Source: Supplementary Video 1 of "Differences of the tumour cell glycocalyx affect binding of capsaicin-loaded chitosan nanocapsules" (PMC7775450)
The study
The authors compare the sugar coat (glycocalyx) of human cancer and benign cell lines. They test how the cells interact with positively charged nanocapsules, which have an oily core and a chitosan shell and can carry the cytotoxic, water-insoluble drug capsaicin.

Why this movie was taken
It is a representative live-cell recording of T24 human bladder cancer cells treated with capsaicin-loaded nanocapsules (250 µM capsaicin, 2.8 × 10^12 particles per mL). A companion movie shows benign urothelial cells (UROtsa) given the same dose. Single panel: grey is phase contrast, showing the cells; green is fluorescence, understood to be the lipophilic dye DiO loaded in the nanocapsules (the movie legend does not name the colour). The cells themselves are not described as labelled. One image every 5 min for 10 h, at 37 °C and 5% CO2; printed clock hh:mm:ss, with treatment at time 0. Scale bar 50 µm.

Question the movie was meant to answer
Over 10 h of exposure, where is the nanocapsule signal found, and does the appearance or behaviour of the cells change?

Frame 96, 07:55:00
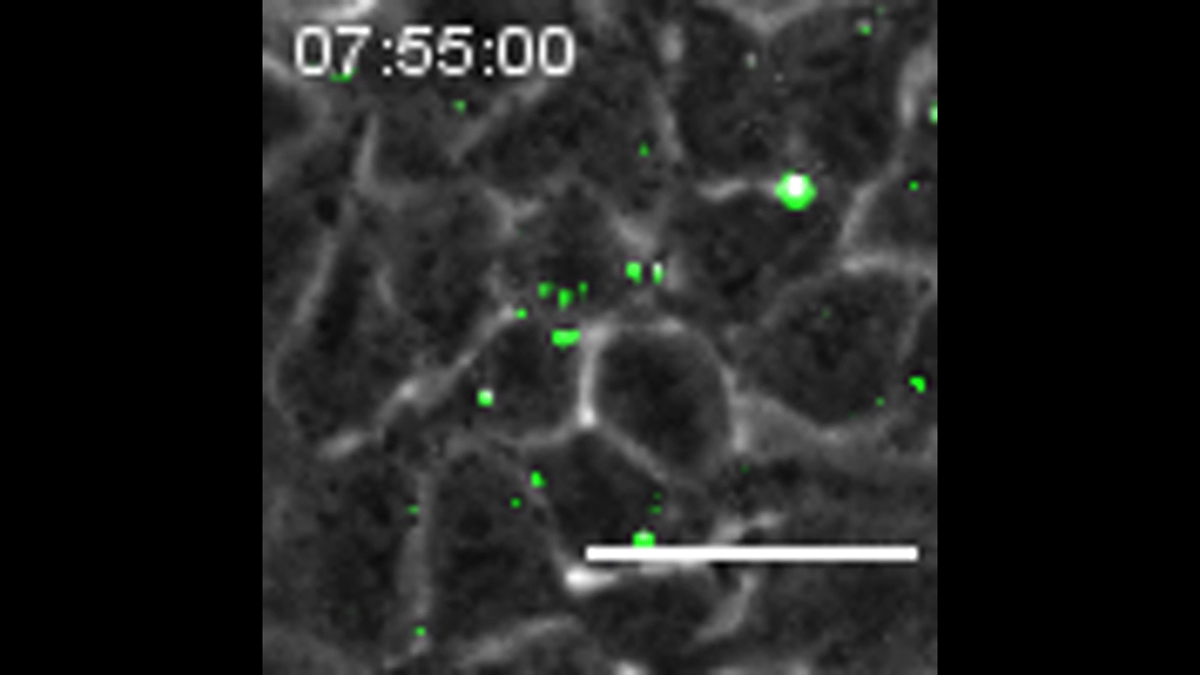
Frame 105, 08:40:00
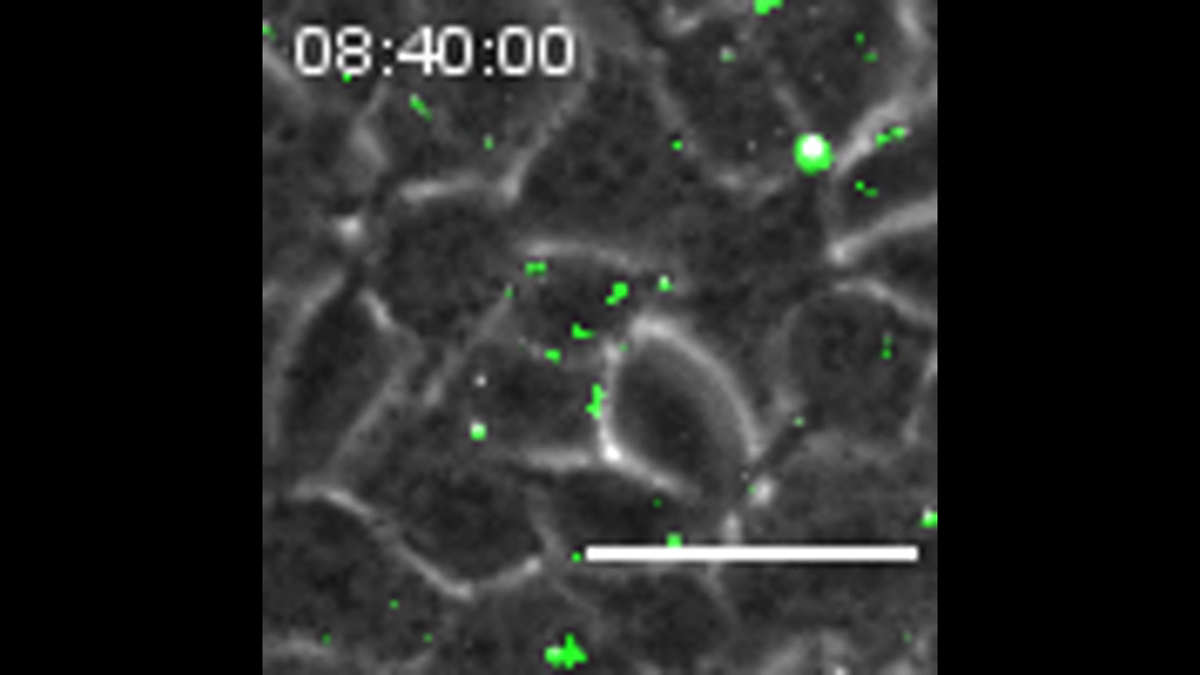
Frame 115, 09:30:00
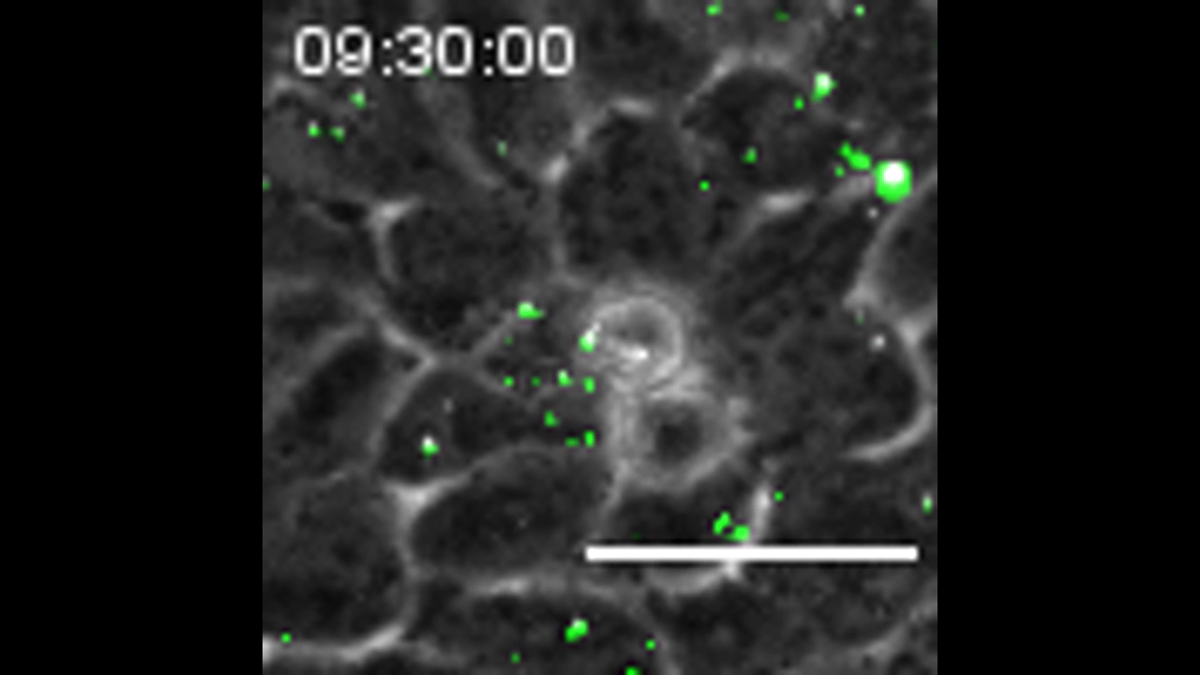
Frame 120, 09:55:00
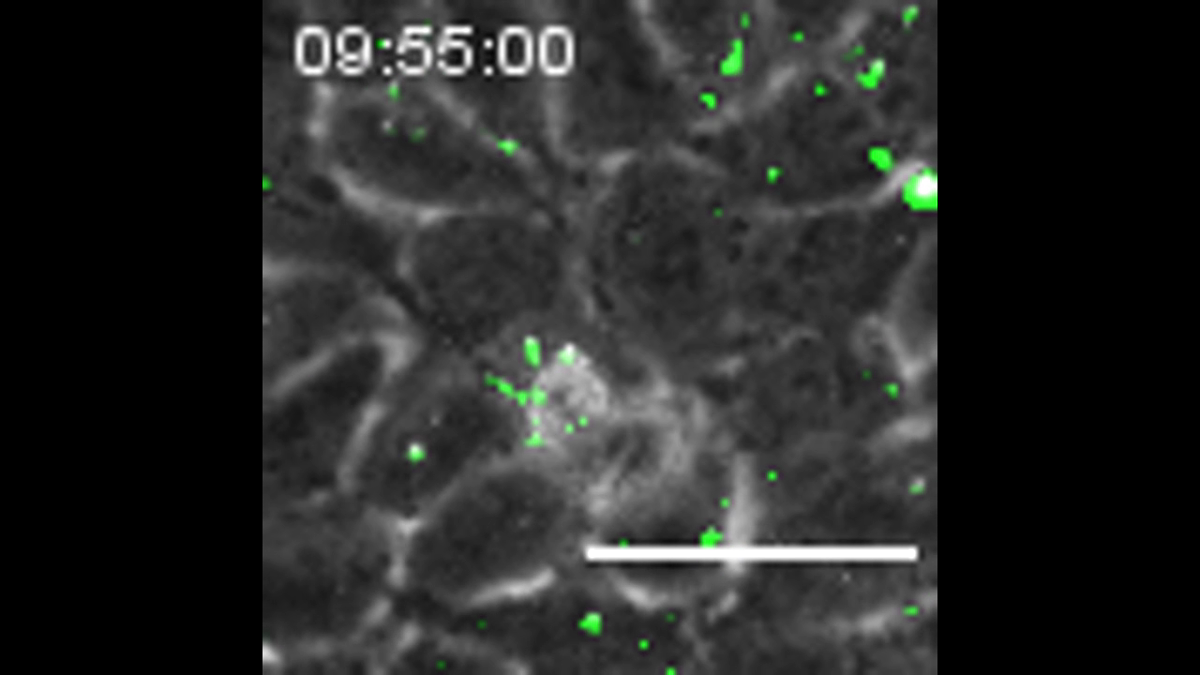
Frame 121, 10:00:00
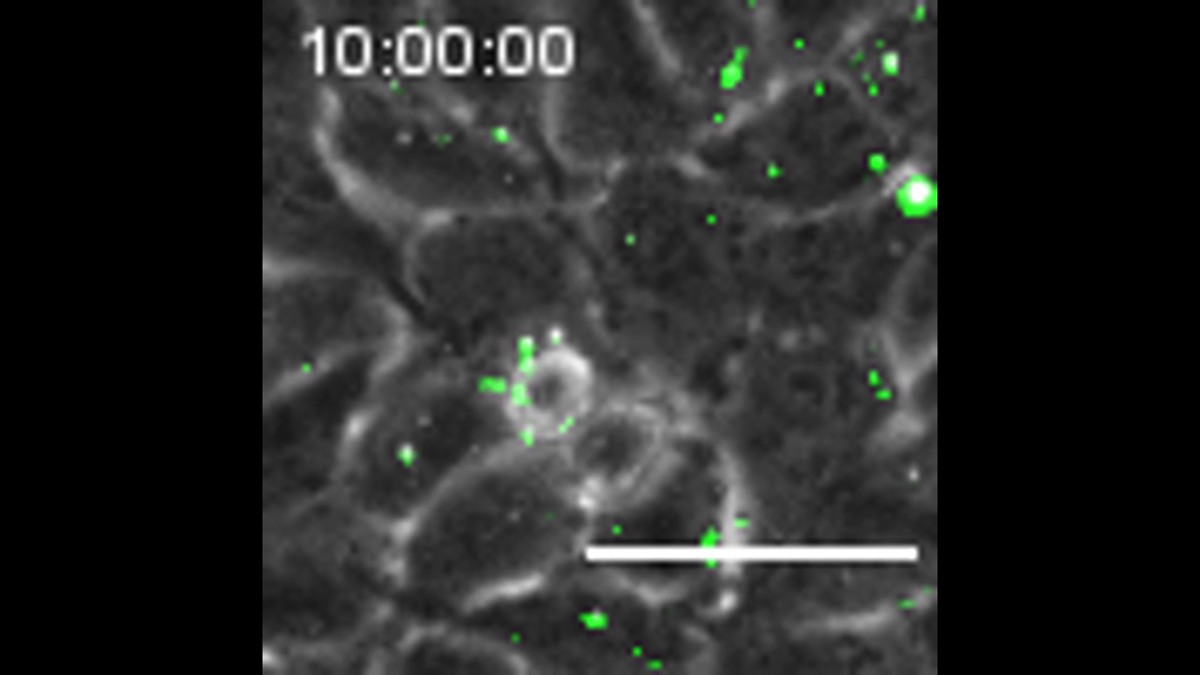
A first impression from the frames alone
Mitotic cell may leave capsule deposits outside on retraction fibres and a daughter may reclaim them. Seen: DiO puncta line up along the cell's upper-left edge at 08:30, and one deposit stretches along the contact at 08:40. When the cell rounds at 08:50 most puncta stay just outside the new rim, some in short rows pointing at it (08:50 to 09:05). Only one lies against a daughter at 09:30. By 09:55 to 10:00 the compact daughter has moved to these deposits and carries several on its rim, with a radial line of signal that shortens. Known: rounding cells leave retraction fibres that guide re-spreading. Inference: capsules on those fibres could be parked outside the cell during mitosis and gathered again at exit, a temporary shed-and-reclaim cycle. Simpler alternative: the puncta belong to the neighbour and the daughter slides over or under it.

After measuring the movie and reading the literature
Dividing cell meets capsule deposits beside it
In the one T24 division examined, the bright capsule deposits already lay outside the cell outline before it rounded up, so no shedding is visible; a daughter then moved sideways into deposits that probably belong to a neighbouring cell.

The decisive test cannot be run: who owns these deposits needs a membrane label and depth, and the movie has neither. What follows concerns one T24 division.

The picture is largely as first described. Puncta flank the upper-left side of the cell, stay outside the ring when it rounds, and are at the rim of a daughter at the end. The step that would make this shedding is missing. In 0 of 16 sampled frames is a punctum clearly inside the cell, and before rounding the upper-left deposits are already 2 to 12 µm outside its phase-bright edge.

A neighbour is the more likely owner. The puncta lie within the outline of the upper-left cell, and several were on the rim of a daughter of the previous division that flattened there. The short rows are no more radial than chance. The "reclaim" is mainly motion of the daughter: about 14 µm, against about 4 µm for the outer end of the row. The radial line is made of existing puncta that merge on the clipped display.

Some measurements go the other way. One faint punctum lies in the strip the cell vacated. Rows did become less tangential on rounding. Puncta broadly follow the sinking neighbour, but two move further than its arc, and one moves 2 µm as the rim drops while the arc is still. In an earlier T24 mitosis two of three deposits stay within 4 µm of the ring but one sits 6 to 12 µm away.

Other divisions give small numbers. One T24 punctum just inside the edge and one UROtsa punctum at the edge stay at the rim as their cells round, which also shows that the measurement can find an inside punctum. A UROtsa deposit that was outside beforehand stays outside and is later met by a daughter. The full cycle is seen in 0 of 1 testable mitosis in the other movies.

The paper material opened does not treat capsules during division, including Fig. 4, Fig. 7 and supplementary Fig. S3. The nearest opened paper shows daughters re-spreading along retraction fibres, without particles; another concerns unequal inheritance of internal particles. Nothing new is established here.

Seen: deposits outside before, during and after rounding, and a daughter reaching them. Untested: ownership, any fibre, any capsule transfer. An ordinary encounter with a neighbour's deposits is about 75% likely, deposits outside any cell about 15%, and shed-and-reclaim about 8%.

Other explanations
1. Parked on retraction fibres and reclaimed (first reader): about 8%. For: one faint punctum in the vacated strip; a stretched deposit that becomes a short radial pair at 107-111; one punctum moving 2 µm as the rim drops; 1 of 3 deposits 6-12 µm off an earlier ring. Against: no fibre resolved; no punctum clearly inside beforehand (0 of 16 frames); rows not radial above chance; one T24 and one UROtsa edge punctum stayed on the rim.
2. Deposits outside any cell, on substrate or in clefts, met by chance: about 15%. For: some sit at contacts. Against: several sit within the neighbour's outline and descend with its arc. No z-data to separate this from the best reading.
3. Drift, focus or display artefact: about 2%. Median steps are under 9 px and puncta persist for tens of minutes, but clipping exaggerates merging and lines.

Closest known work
Nearest opened: PMC7614879 (passages). Rounding cells stay attached by retraction fibres and daughters re-spread along them into the mother's footprint. Same: re-spreading after division. Different: no particles.
PMC7671523 (opened at passages): nanoparticles taken up are shared unequally between daughters. Same: particle fate at division. Different: internal cargo.
Not opened, abstract openings only: PMC4910015 (caveolin-1 at retraction fibres), PMC10799373 (large vesicles released in melanoma division), PMC11473597 (migrasomes); none of these openings mentions parked and reclaimed particles.
What is left as new: nothing established. Particles parked on mitotic fibres and reclaimed were not found in six searches, but this movie does not show that either.

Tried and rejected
Drift over six patches: too small to explain the daughter's approach. Radial alignment: no excess over chance, small repeated sample. Motion of puncta against neighbour arc and focal rim: mixed. Circle fits to the earlier T24 mitosis: the large deposit's centroid is 2.7-3.9 µm and a small one 0.9-3.5 µm from the fitted ring (frames 51-56), but a third is 6-12 µm outside; the frame 50 fit failed. My first version said that cell kept its deposits on the rim; that is narrowed here. Contours at frame 62 and 107-109 are imperfect. Origin of the deposit pair before about frame 84 could not be assigned.

